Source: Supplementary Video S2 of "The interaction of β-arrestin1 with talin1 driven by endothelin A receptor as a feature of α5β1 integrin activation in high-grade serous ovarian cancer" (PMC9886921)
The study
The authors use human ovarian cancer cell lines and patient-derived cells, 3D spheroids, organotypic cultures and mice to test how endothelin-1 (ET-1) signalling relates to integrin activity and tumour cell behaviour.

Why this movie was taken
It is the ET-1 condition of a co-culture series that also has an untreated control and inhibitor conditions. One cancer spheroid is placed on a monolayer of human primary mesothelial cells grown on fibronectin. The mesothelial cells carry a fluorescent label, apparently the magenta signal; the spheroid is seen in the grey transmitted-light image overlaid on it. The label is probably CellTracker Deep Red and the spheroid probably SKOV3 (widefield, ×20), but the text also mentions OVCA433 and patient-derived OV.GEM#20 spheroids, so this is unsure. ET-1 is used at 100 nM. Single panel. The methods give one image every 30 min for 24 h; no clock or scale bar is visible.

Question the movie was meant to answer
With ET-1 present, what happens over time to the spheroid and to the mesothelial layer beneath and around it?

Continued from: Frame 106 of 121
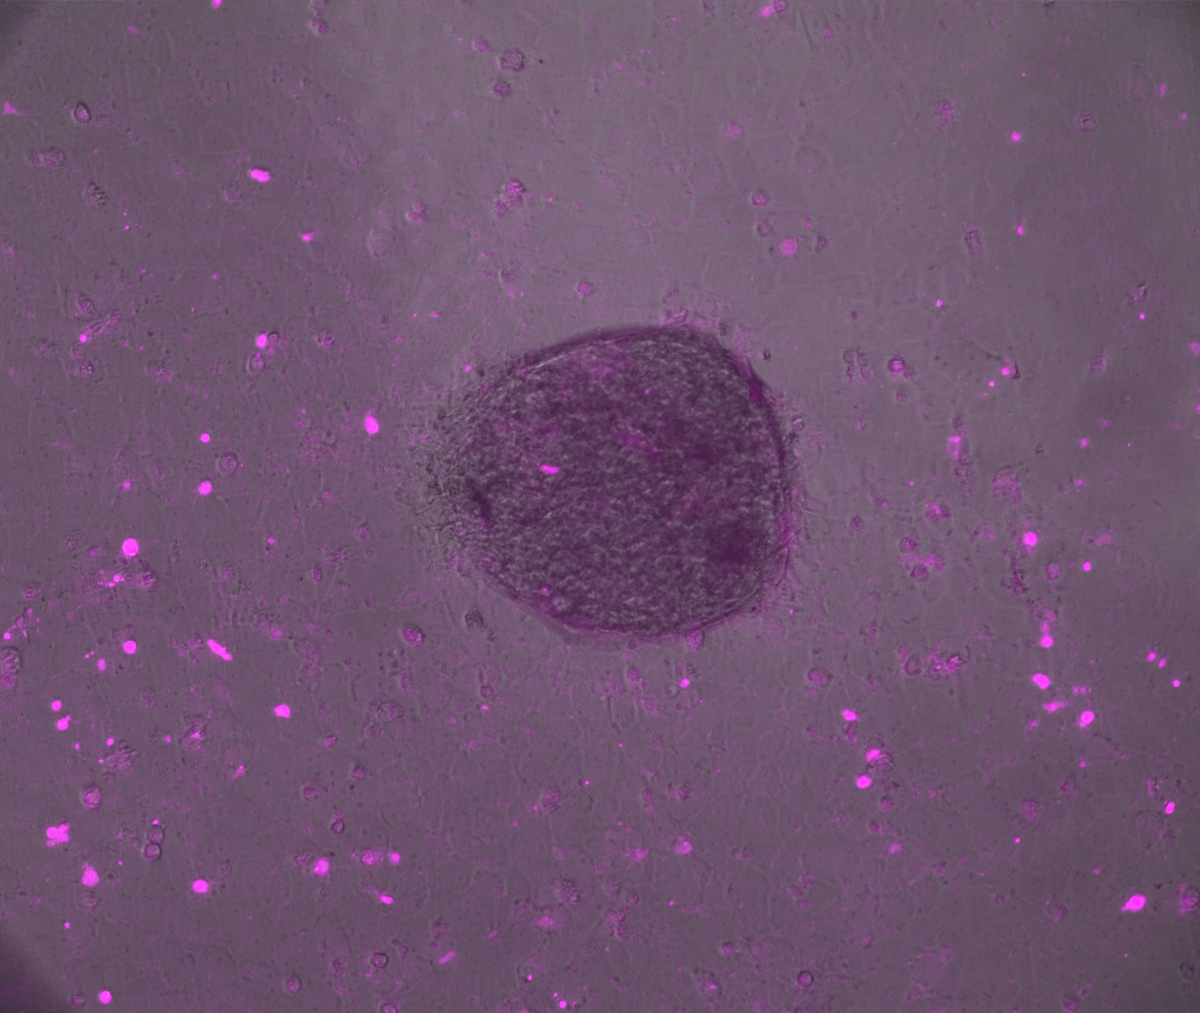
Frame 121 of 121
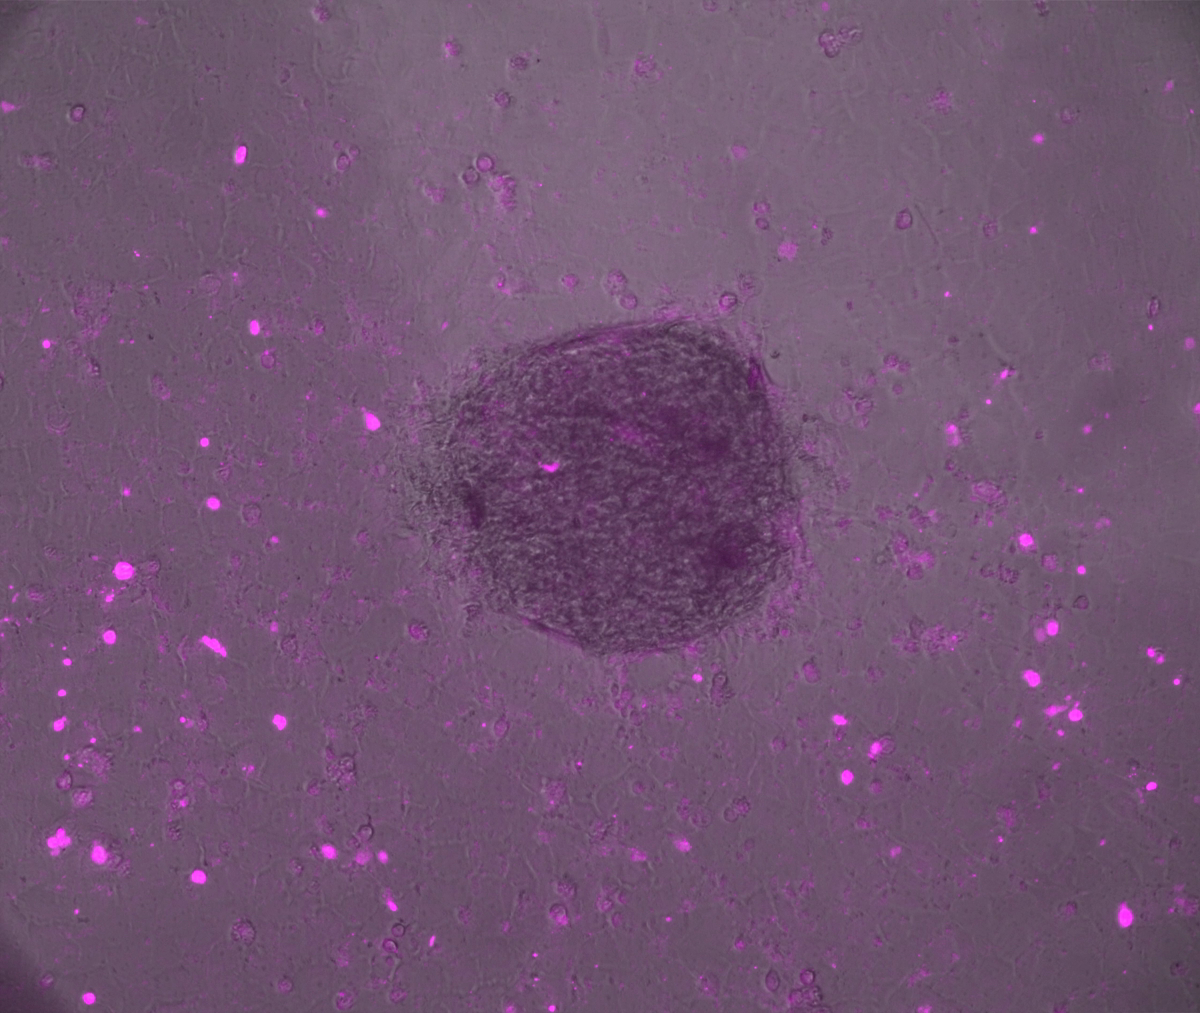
The spheroid now sits in a near-complete clearing of the mesothelial layer and is fraying around much of its own rim. Beneath the mass, label has been lost from about two-thirds or more of the footprint, apart from scattered specks; the remaining label is concentrated in thin lines and clumps along the border. Displacement of mesothelial cells to the rim explains this better than dimming of the dye, since labelled cells persist outside.

The skirt broadens, and the opposite flank loses its smooth, dark border to a granular fringe with fine radial processes. The projected area, fringe included, rises by about 13% over this interval, so outward spreading has replaced compaction. Growth favours crawling cancer cells, probably driven by actin and integrin adhesions, but on the far lower flank the fringe contains clumps of mesothelial label, so part of it is retracted mesothelial cells. The central mass still holds together.

Outside the rim there is no general push or pull: the bright body ahead of the skirt stays put, and other bodies move both toward and away from the spheroid. New rounded bodies near the upper rim could be shed cancer cells or retracting mesothelial cells. Crediting ET-1 requires the control.

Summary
The spheroid opens the mesothelial layer from below before its cells visibly spread. The file holds 24 distinct images, mostly repeated five times, so times are approximate and assume 24 h with about one image per hour. Tiny gaps under the middle (frame 1) become two holes covering about 6% of the footprint (frame 11, about 2 h). They merge and grow to about 17% at frame 36 (7 h), a quarter at frame 51 (10 h), and two-fifths at frame 91 (18 h). By frames 106–121 (21–24 h) two-thirds or more is label-poor, with mesothelial label crowded in a bright rim. A separate gap opens on one flank at about frame 26 (5 h); cancer cells spread over it as a granular skirt from frame 51. Meanwhile the outline compacts by about 13% (to frame 76), then frays and expands (frames 106–121). Integrin adhesion and actomyosin pulling probably drive this, but neither is labelled. Rounded and blebbed bodies become more numerous across the field.

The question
The movie answers it: with ET-1 present, the mesothelial layer beneath this spheroid is cleared from most of the footprint, and the spheroid compacts, spreads from one flank and finally frays around much of its rim. Clearing stays under the tumour; bodies outside are not pushed outward together. In the untreated movie a gap is also present at the start and enlarges, but only about 15–20% of the footprint is cleared by the end, and no granular fringe forms. Ambrisentan alone shows no gap, and ambrisentan plus ET-1 only a small late one. This fits an ET-1, endothelin A receptor effect. However, ambrisentan plus ATN-161 plus ET-1 still shows a sizeable gap, and each condition is a single spheroid of different size and shape, so the movies suggest rather than prove it. The processing of the overlay and the faint label make the areas estimates.

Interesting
First, clearing starts beneath the spheroid at tiny pre-existing gaps (frames 1–36), and the untreated spheroid also enlarges a gap that was there at the start. Weak spots in the layer may seed invasion. I am confident that gaps enlarge, unsure whether they began as flaws. Imaging the layer before the spheroid is added, or making gaps by laser, would test this.

Second, the flank gap (frame 26) precedes the skirt (frame 51 onward). Cancer cells probably spread once matrix is exposed, rather than crawling over mesothelial cells. I am confident of the order, less of the cause. Imaging fibronectin and active α5β1 at the gap would help.

Third, mesothelial label collects at the rim and in the fringe (frames 86–121), so displaced cells probably retract and pile up. Some fringe that looks like invading cancer cells may be mesothelial. Confidence is moderate; labelling the cancer cells too would settle it. In the Y-27632 plus ET-1 movie only a small central gap appears, near the end, which fits a need for ROCK-driven contraction but is one spheroid.

Fourth, rounded or blebbed bodies accumulate far from the tumour (frames 16–121). Mesothelial cells may be stressed, dividing or dying. ET-1 itself stimulates mesothelial proliferation and a mesenchymal change in other work (PMC8672058), so a direct effect is possible. I am fairly sure they increase, though focus contributes. Mesothelium-only cultures with and without ET-1, imaged with caspase and mitosis markers, would distinguish these.

